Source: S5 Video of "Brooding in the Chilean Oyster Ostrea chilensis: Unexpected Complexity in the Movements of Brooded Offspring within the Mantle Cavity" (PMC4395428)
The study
Females of this oyster keep their young inside the mantle (pallial) cavity, close to the gills, for about eight weeks. The authors put an endoscope through a hole cut in the shell of living adults to see how food, embryos and veliger larvae are carried in the cavity.

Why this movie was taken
It is one of the recordings on transport at the gill, using added particles. Small pulses of non-toxic, light-reflective red plastic particles (2-10 µm) were added to the water to make movement visible. Oysters were kept in 1 L aquaria with the microalga Isochrysis galbana at 17-18 °C and filmed once pumping. The single round view is through a 2.5 mm endoscope tip under cold xenon light. A red line drawn on the opening frame marks the dorsal groove; it is not signal. Later labels put anterior at left and posterior at right. It is not stated whether this oyster was brooding. No scale bar or clock is visible in the frames supplied; frame interval not stated.

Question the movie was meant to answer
Where do the red particles go in the cavity, in which directions, and how do they move relative to the gill surface and dorsal groove?

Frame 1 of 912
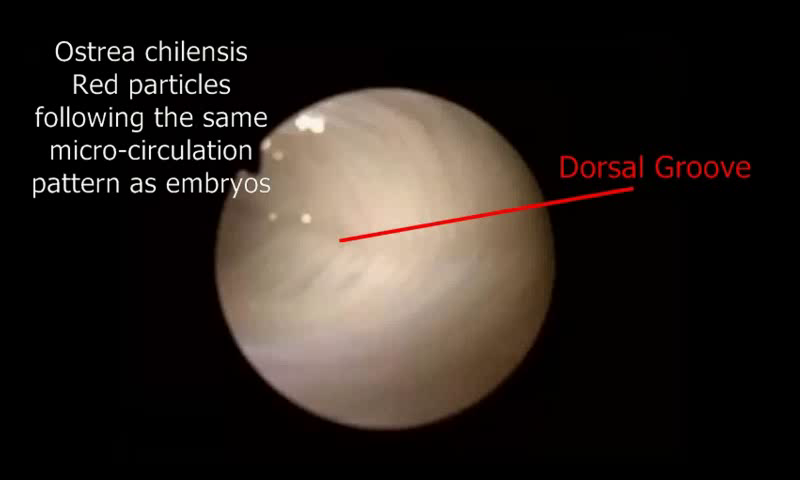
The oyster's gill is both its pump and its particle conveyor, and here it appears as a pale, faintly ridged surface whose filaments run in from both sides toward the marked dorsal groove. The groove therefore probably lies between two gill faces, and ventral is away from it on each; I call the face beyond the groove the first and the nearer, folded one the second. In oysters generally, lateral cilia on the filaments drive water, while frontal cilia move captured particles over the gill surface (PMC4968879) to marginal or dorsal grooves. Ciliated tracts in these grooves then carry material anteriorly to the labial palps and mouth, in mucus or in a more fluid suspension.

In a brooding female, embryos share this cavity, so the same currents could keep them circulating. The 2-10 µm plastic particles will test that by making the paths visible. They are much smaller than embryos and passive, so they report ciliary and water transport, not larval swimming. The title's match to embryo paths is the authors' conclusion, not yet evidence.

For now the gill is at its starting state, with no recognisable tracer on the filaments or in the groove. Two pale specks lie on the groove line and others sit near the edge of the view; they could be suspended material or glints. Cilia are not resolved, and pumping is known only from the protocol, so flow direction and speed remain open.

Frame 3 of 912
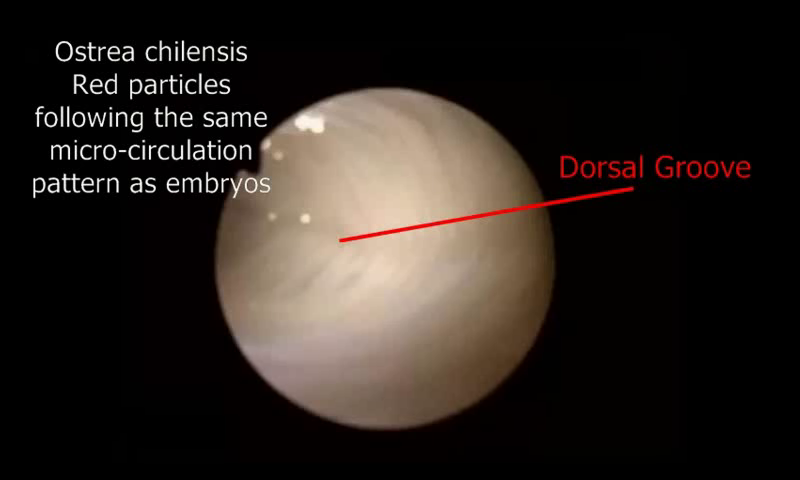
The oyster's gill shows no visible transport over these two frames: the filaments and folds beside the dorsal groove keep their arrangement, and no tracer has appeared on them or in the groove. The gill is not visibly contracting or withdrawing either, so the surface over which particles should travel is steady for now.

The two pale specks on the groove line keep their spacing and barely shift. So short an interval cannot tell a glint from a particle riding slowly in the groove, so they are worth following. The stillness does not mean the cilia have stopped. They are too small to resolve here, and clear water moving between filaments would leave no trace, so the oyster could well be pumping while its currents remain invisible until the particles arrive.

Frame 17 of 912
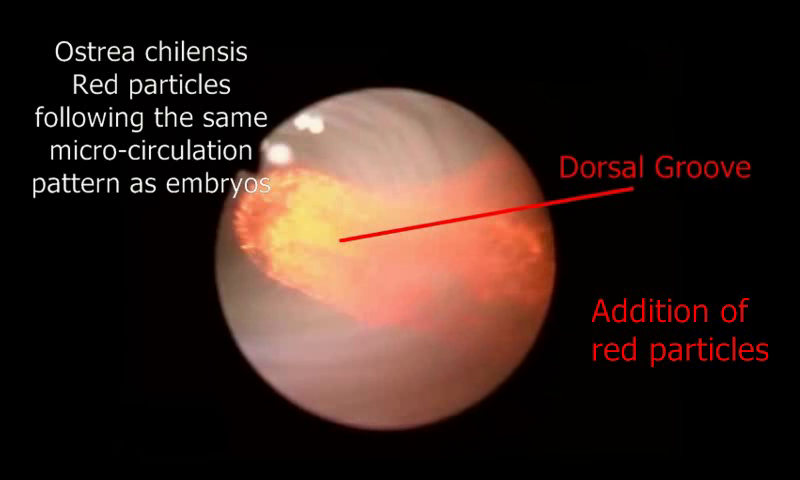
The oyster's pallial cavity now receives the tracer pulse, which sweeps over the gill as a dense cloud rather than as sorted streams on the filaments. The cloud first reaches from the posterior side to about the marked groove, then extends across to the anterior side, so its front advances posterior to anterior if the later labels fit this view. That agrees with anterior transport toward the mouth, but it is not yet proof of ciliary transport. The particles arrive abruptly and as a broad, blurred mass, so the momentum of the addition probably contributes, along with any pumping current.

The groove may already be carrying material. Before the cloud covers it, the pale speck nearest the pointer creeps anteriorly along the groove line by about 1% of the view's width, while the filaments and a strong glint on the first face stay fixed. The step is small but argues against a fixed glint.

Much of the cloud probably hangs in the water above the gill, veiling the groove, so capture of tracer cannot be judged yet. A bright body appears near the anterior end of the visible groove and then lies farther out on the first face; it could be a bubble or loose material moved by the pulse.

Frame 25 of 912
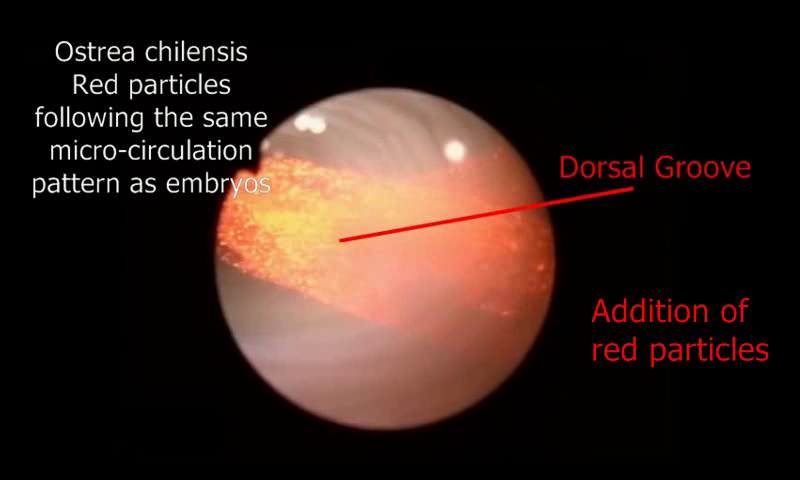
The tracer's first rush through the oyster's cavity runs out: the rounded front reaches the anterior edge of the view early in the interval, and by its end the cloud has stopped advancing inside the view. Beyond that edge its speed can no longer be followed. Over the first face the cloud's texture even begins to shift posteriorly, so the push of the addition may already be giving way to another current.

A bright body supports this. It travels from the anterior side across the first face toward the posterior edge, in a nearly straight line and opposite to the tracer front. It is probably a bubble or loose body carried by water above the gill, since a glint from fixed tissue would not travel like this.

The cloud's oblique margin over the second face stays sharp and nearly fixed, so the flow is probably confined by tissue beside the groove, although a nearer fold could simply hide particles. The dense core breaks into grains, suggesting that the pulse is stretching and diluting, or partly coming into focus. Particles are not yet visibly sorted into filament tracts, so frontal ciliary capture remains unshown.

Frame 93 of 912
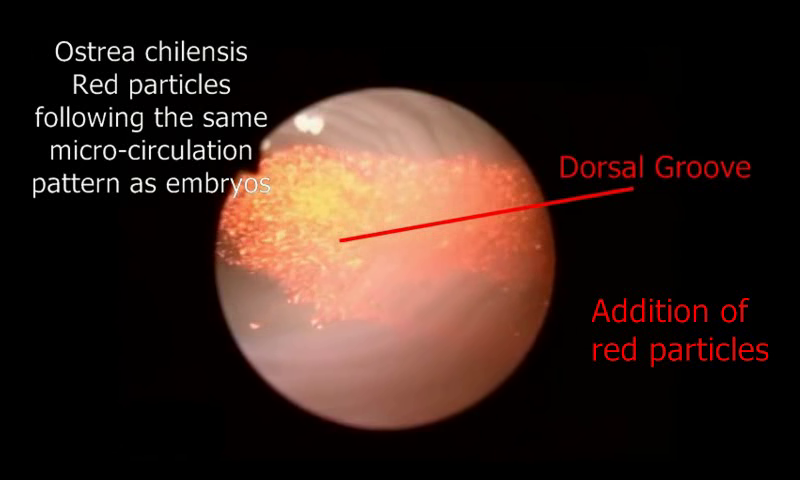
The oyster's cavity now carries the tracer back the other way: once the anterior rush has stopped, the grains of the cloud stream steadily posteriorly over the groove and the first face. They cross about a quarter of the view's width there during the interval, and about half as far nearer the second face. The cloud's outline hides this, because fresh tracer keeps entering at the anterior edge, presumably material that had been pushed past it.

The first anterior rush therefore owed much to the addition and is weak evidence for ciliary transport. The posterior stream runs at nearly constant speed through the second half of the interval. Leftover momentum should fade, so a sustained pallial current above the gill is the better guess.

On the second face, the cloud's sharp ventral margin turns ragged, and a few grains emerge beyond it. Those toward the anterior edge move a little further anteriorly and ventrally, while one near the posterior edge moves slightly posteriorly and ventrally. The margin was therefore not a fixed tissue barrier, as I suggested earlier. Spreading, sinking or weak surface currents could explain these small paths.

The visible filaments stay still, and no file of tracer marks capture by frontal cilia or flow along the groove.

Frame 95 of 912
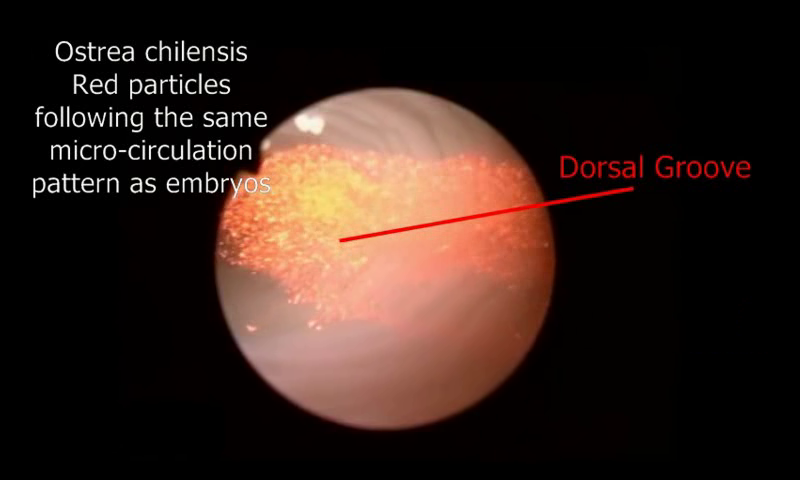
The oyster's cavity keeps carrying the tracer posteriorly: over these two frames the cloud over the dorsal groove and first face moves by another small step, under 2% of the view's width, while its outline hardly changes and the gill filaments do not move. The posterior stream therefore continues at its earlier pace, with no new surge of particles entering from the posterior side. The addition caption disappears here, but that alone does not tell us when delivery ended.

The outlying grain beyond the ventral margin on the second face, toward the anterior edge, shifts very slightly further anteriorly and ventrally. That continues its earlier path away from the groove, but one small step cannot separate a weak ciliary current from sinking. The gill's cilia may well be beating under the cloud; telling their transport from flow in the water above needs grains that keep moving in consistent files along the filaments or groove, and no tracer does so yet.

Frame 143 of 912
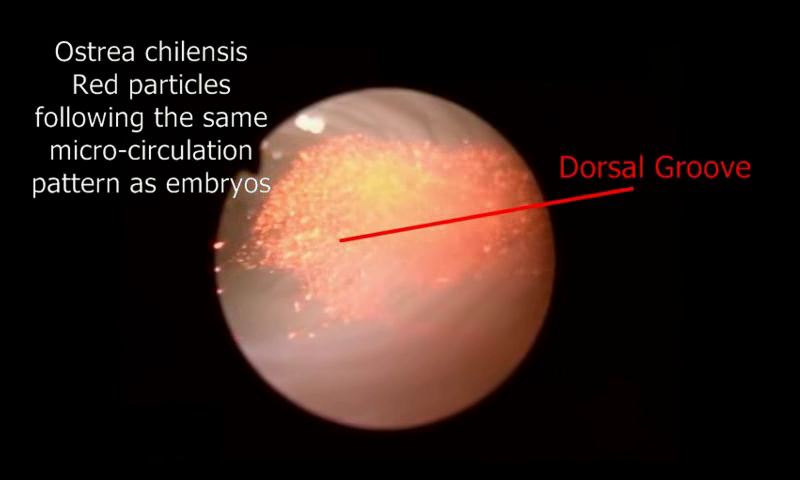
The oyster's cavity now visibly carries tracer in two opposite directions. The posterior stream over the groove and first face keeps its steady pace, and because little new tracer enters from the anterior edge any more, the cloud's anterior margin at last pulls back. Meanwhile a grain at its anterior corner on the second face travels on to the anterior edge, and others along the margin there creep ventrally and somewhat anteriorly. Because the filaments stay still, the particles are moving rather than the view.

Sinking or simple spreading would not carry the whole cloud back like this, and a recoil of the added pulse should by now be slowing. The pattern suggests a sustained shear or eddy, with a posterior current in the water above and slower, differently directed movement near the second face. In a companion recording of the same study (S11), the authors label embryos going posteriorly in a female counter-current beside others going anteriorly in the dorsal groove, so a similar current may act here. The depths of the streams are unknown.

The escaping grains are scattered rather than filing along filaments, and the groove is still mostly veiled, so entry of tracer into it remains unshown.

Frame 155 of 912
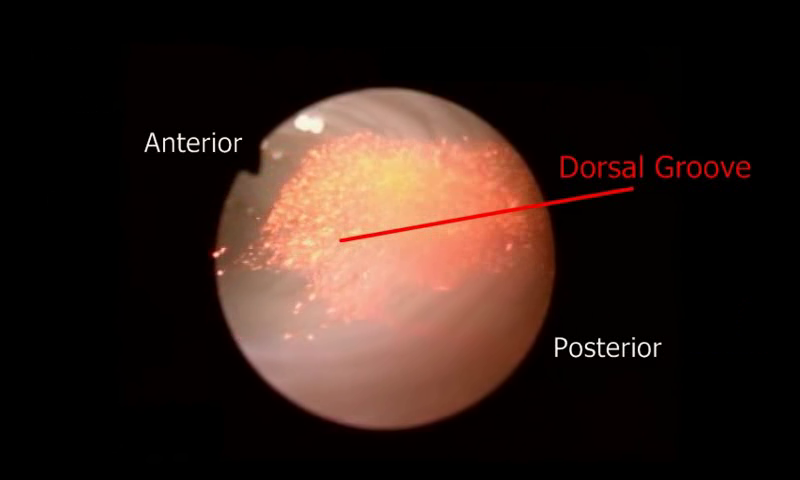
The oyster's cavity keeps up the slow two-way circulation: the main cloud retreats a little further from the anterior side, its dense core shifting slightly posteriorly, while outlying grains below its ventral margin creep anteriorly and ventrally. The anterior and posterior labels now shown support the directions used so far. With the filaments still, this persistence favours a continuing shear or eddy over a brief recoil of the pulse, although residual flow from the addition remains possible.

The foremost grains no longer make clear anterior progress. They slip ventrally at the anterior edge of the view, and the most ventral one is lost from sight. Their path may bend down the gill face, perhaps under surface ciliary currents, but sinking would look similar. An elongated bright body there resolves into two pieces, probably neighbouring grains or a loose clump; mucus binding cannot be inferred. Entry into the veiled groove remains unshown.

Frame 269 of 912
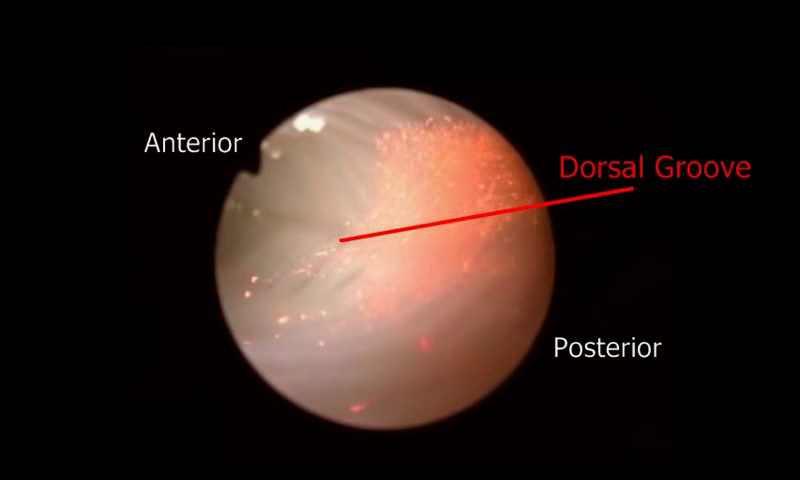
The oyster's cavity now separates the tracer into lasting streams, so brief recoil of the pulse becomes less likely. The main cloud withdraws posteriorly by about a quarter of the view's width, uncovering motionless filaments that converge toward the groove. A string of grains beside the groove on the second face, and a pair near the anterior edge, also drift posteriorly. Farther ventrally on the second face, grains and larger blurred bodies instead travel ventrally and somewhat anteriorly.

The groove itself runs the other way from the cloud. A pale speck on the uncovered groove line, probably the one seen before the tracer came, creeps anteriorly by about 4% of the view's width, and a second speck ahead of it does the same. These are not red tracer, but steady movement along the groove against the cloud's direction fits a ciliated tract.

The ventral paths would suit frontal cilia carrying material toward the ventral margin, a known route in oyster gills, with the larger bodies perhaps being aggregates. Sinking could still add the ventral component, but it does not explain the anterior one. The posterior stream probably lies in water above the gill.

A simple closed eddy, which I suggested earlier, now fits poorly: grains near the anterior edge slip ventrally, whereas that rotation should lift them toward the groove.

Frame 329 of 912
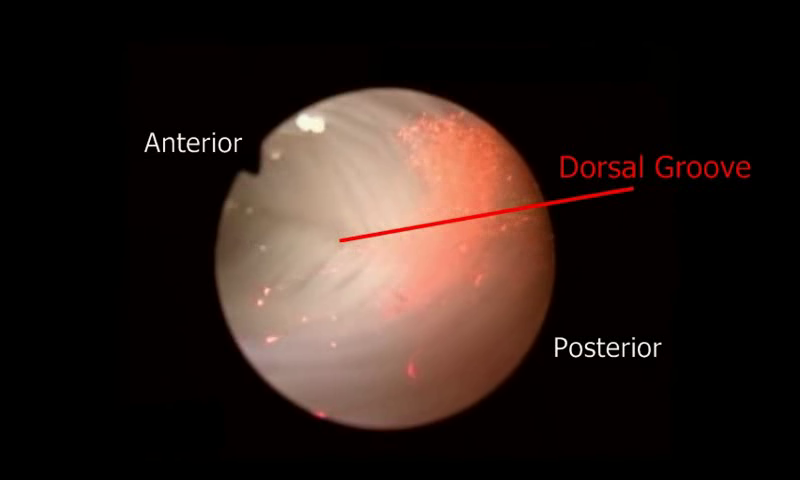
The oyster's cavity keeps clearing tracer posteriorly, most clearly on the first face close to the groove, where the cloud's anterior margin becomes concave while its outer parts lag. The posterior stream may be strongest there, although the cloud may also be thinning as its water mixes or is drawn between filaments. The string of grains beside the groove on the second face drifts posteriorly toward the cloud and fades, probably rejoining it or leaving focus.

The pair near the anterior edge keeps creeping posteriorly and ventrally, as does an elongated body within the cloud, while a larger neighbouring grain and the most ventral bodies on the second face keep moving anteriorly and ventrally. Their shared ventral component suits frontal ciliary transport down the gill face, with differing currents probably adding the sideways motion; sinking remains an alternative.

The pale speck on the groove line moves on anteriorly, now only about 2% of the view's width, so the groove still seems to carry material toward the palps while the water above goes posteriorly. The exposed filaments stay still, and no file of red tracer is yet visible in the groove.

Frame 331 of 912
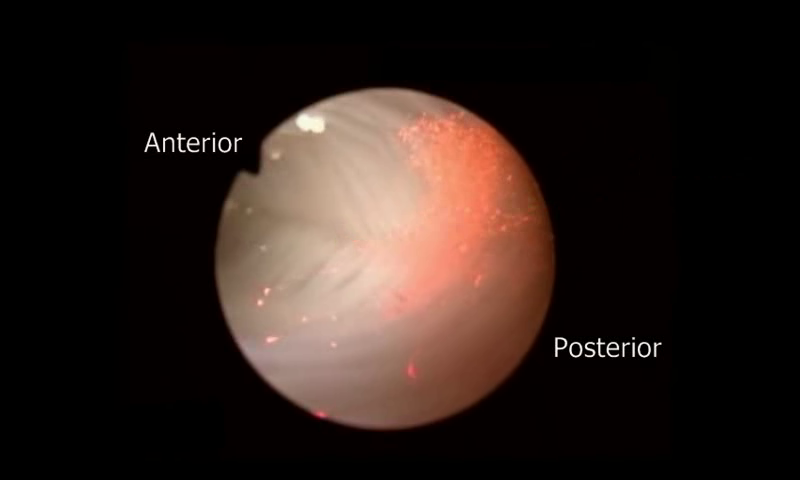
The oyster's tracer distribution does not visibly change over these two frames: the cloud keeps its concave anterior margin, the outlying grains hold their places and the filaments stay still. The cloud's slightly stronger tint appears as the drawn pointer disappears, so it probably reflects image encoding rather than a new pulse of particles.

The groove region can now be seen without the pointer. Tracer extends across it without a clear gap or a dense stripe, so there is no sign that particles have concentrated in the groove under the cloud, although the cloud could hide those inside. Just anterior to the cloud, a faint tinted haze with specks lies where the pointer ended, on the line where the filaments of the two faces meet. A loose row of grains lies toward the posterior edge. Whether the haze and these grains are travelling along the groove or merely hanging above it will depend on their later paths.

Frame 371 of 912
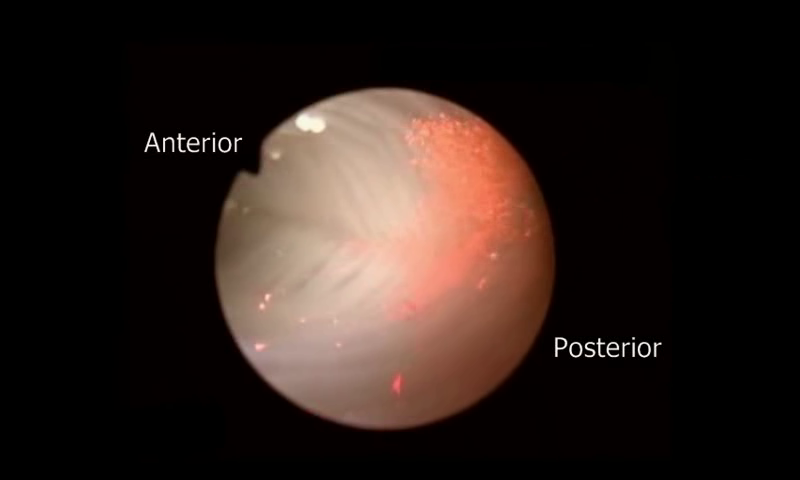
The oyster's cavity keeps carrying tracer along different paths at once, which fits layered currents over the gill better than one common drift. The cloud's posterior withdrawal has nearly stalled at its margin, but one grain travels several times farther posteriorly and slightly ventrally, emerging beyond the cloud on the second face. The lone large body farther ventral there moves the opposite way, anteriorly and ventrally, as does a grain at the anterior edge, while its neighbouring pair creeps posteriorly.

These paths progress steadily, without a new pulse, while the filaments stay still. Ciliary transport near the gill probably adds the shared ventral component, as frontal cilia do in other oysters. Sinking cannot be excluded, but alone it would not send grains in opposite directions along the body axis.

The loose row near the posterior edge breaks up and shifts posteriorly and toward the second face, so it was not an anterior groove file. In the groove, the pale speck near the anterior edge edges on anteriorly, and the faint haze also seems to extend slightly that way as the cloud holds back. The haze is too faint to be sure, but both fit a slow anterior groove current.

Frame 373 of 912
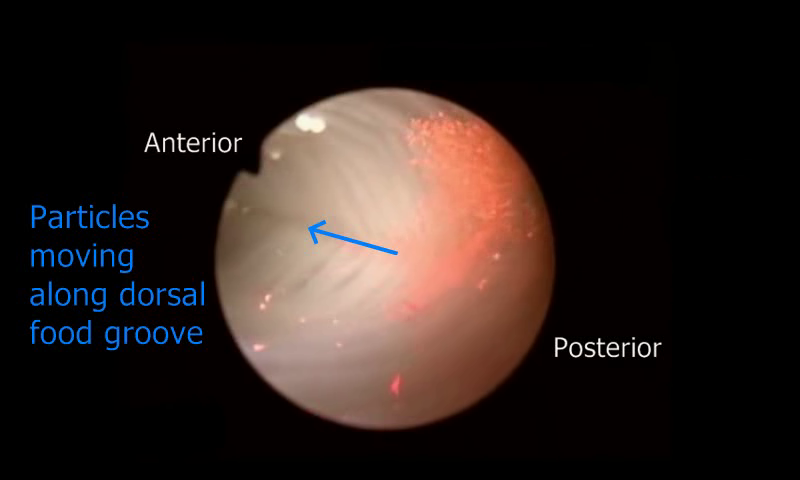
The oyster's tracer pattern barely changes over these two frames: the cloud, the outlying grains and the filaments all keep their places, apart from a very slight anterior shift of the most ventral body. What is new is the authors' reading that particles are moving anteriorly along the dorsal food groove, the ciliated channel that in other oysters leads food toward the palps and mouth.

Their arrow runs from the cloud's concave margin past the faint tinted haze, so this haze is probably the material they mean. The slow anterior creep already seen in the pale specks on the same line agrees with that reading. If so, the groove is carrying tracer anteriorly beneath water that moved posteriorly. These two frames alone cannot show the movement, and the arrow now covers part of the path. A haze front or red grains found farther anterior along the groove would confirm it.

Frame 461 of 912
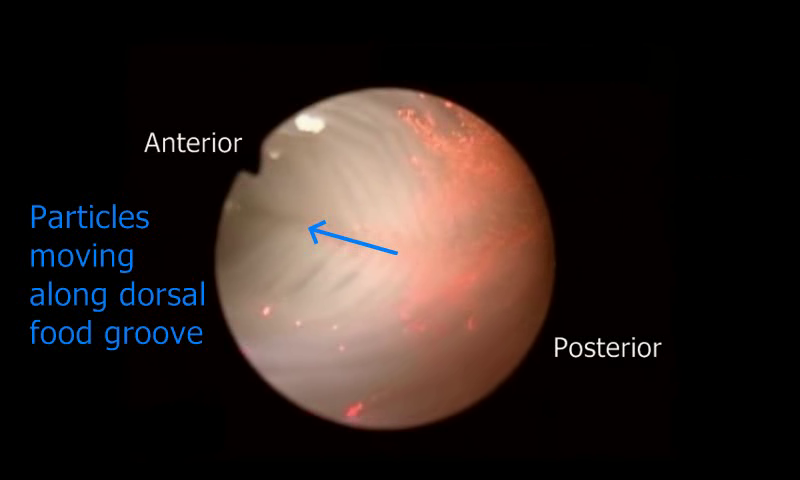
The oyster's gill is clearing the tracer cloud by thinning as well as by drift, and the first face now shows its own transport. Bright grains at the outer edge of the dense patch there, still until recently, travel ventrally and anteriorly by about 5% of the view's width, away from the groove. Behind them the patch breaks into short strings roughly along the exposed filaments. Both suit sorting by filament ridges and their frontal cilia, while finer particles may be diluted, carried off or drawn between filaments; the strings could also be suspension stretched by flow.

On the second face opposed paths persist: one grain leaves posteriorly, while the large ventral body keeps gliding anteriorly and ventrally. The elongated body, earlier drifting posteriorly, now moves ventrally and slightly anteriorly, perhaps because it has entered a current nearer the gill.

The pale speck in the groove creeps on to near the anterior edge and fades. Faint tint and specks persist beside the arrow as the cloud above fades, which fits a thin supply to the groove, but the arrow covers most of the path and the tracer's own advance cannot be followed here.

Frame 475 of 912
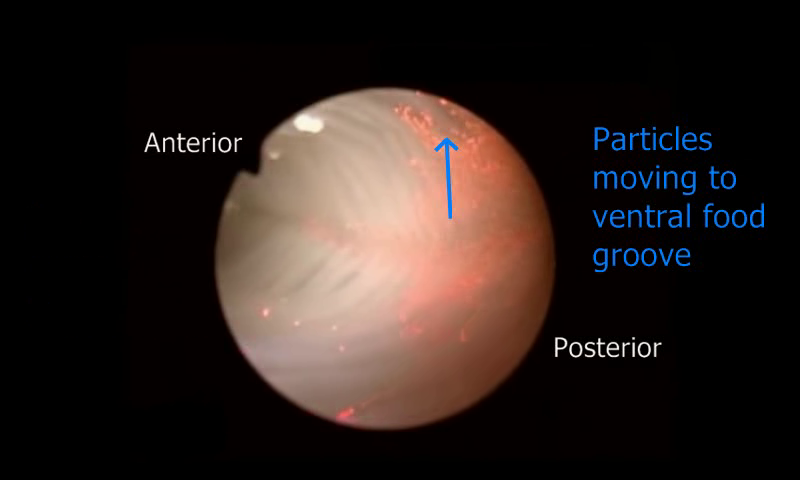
The oyster's dorsal groove now shows red tracer well anterior of the cloud: with the earlier arrow gone, a thin tongue tapers along the groove, its tip about 13% of the view's width beyond where the faint haze had ended before that arrow was drawn. The tracer has therefore probably travelled anteriorly under the arrow, as the authors read it. In the last frames the tip advances only by about 1% of the view's width, a slow creep like that of the earlier pale specks.

The gill also appears to carry tracer away from the groove on both faces, toward two ventral margins. The authors' new arrow points from the groove into the patch on the first face, marking that direction as ventral. The patch's granular anterior tip edges away from the groove, while on the second face the elongated body and the large ventral body move away from it and anteriorly. Sinking alone would hardly drive both sides apart, so frontal cilia beating ventrally now explain these paths better, although spreading water could contribute. Arrival at a ventral groove is not visible.

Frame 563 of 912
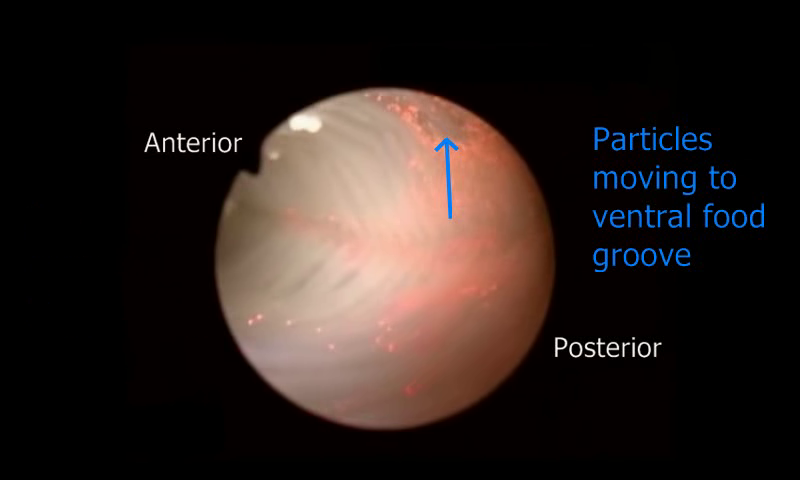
The oyster's dorsal groove now appears to carry tracer anteriorly: the thin tongue lengthens along it and specks reach beyond its earlier tip, while the flanking filaments stay still. This is the best support yet for a ciliated groove current toward the palps. The advance is small and gradual, and a diffuse front may understate particle speed.

Both gill faces keep moving tracer ventrally. On one, granules leave the patch's tip and pass along to the edge of the view, and its centre clears to bare tissue. On the other, the elongated body travels steadily ventrally and anteriorly, faster than the groove front, and the large ventral body leaves the view. Frontal cilia probably drive these paths, though the ventral groove itself is unseen.

Grains on this second face creep anteriorly, while a row nearer the dorsal groove slips slightly posteriorly. That row probably still hangs in overlying water, so layered flow persists.

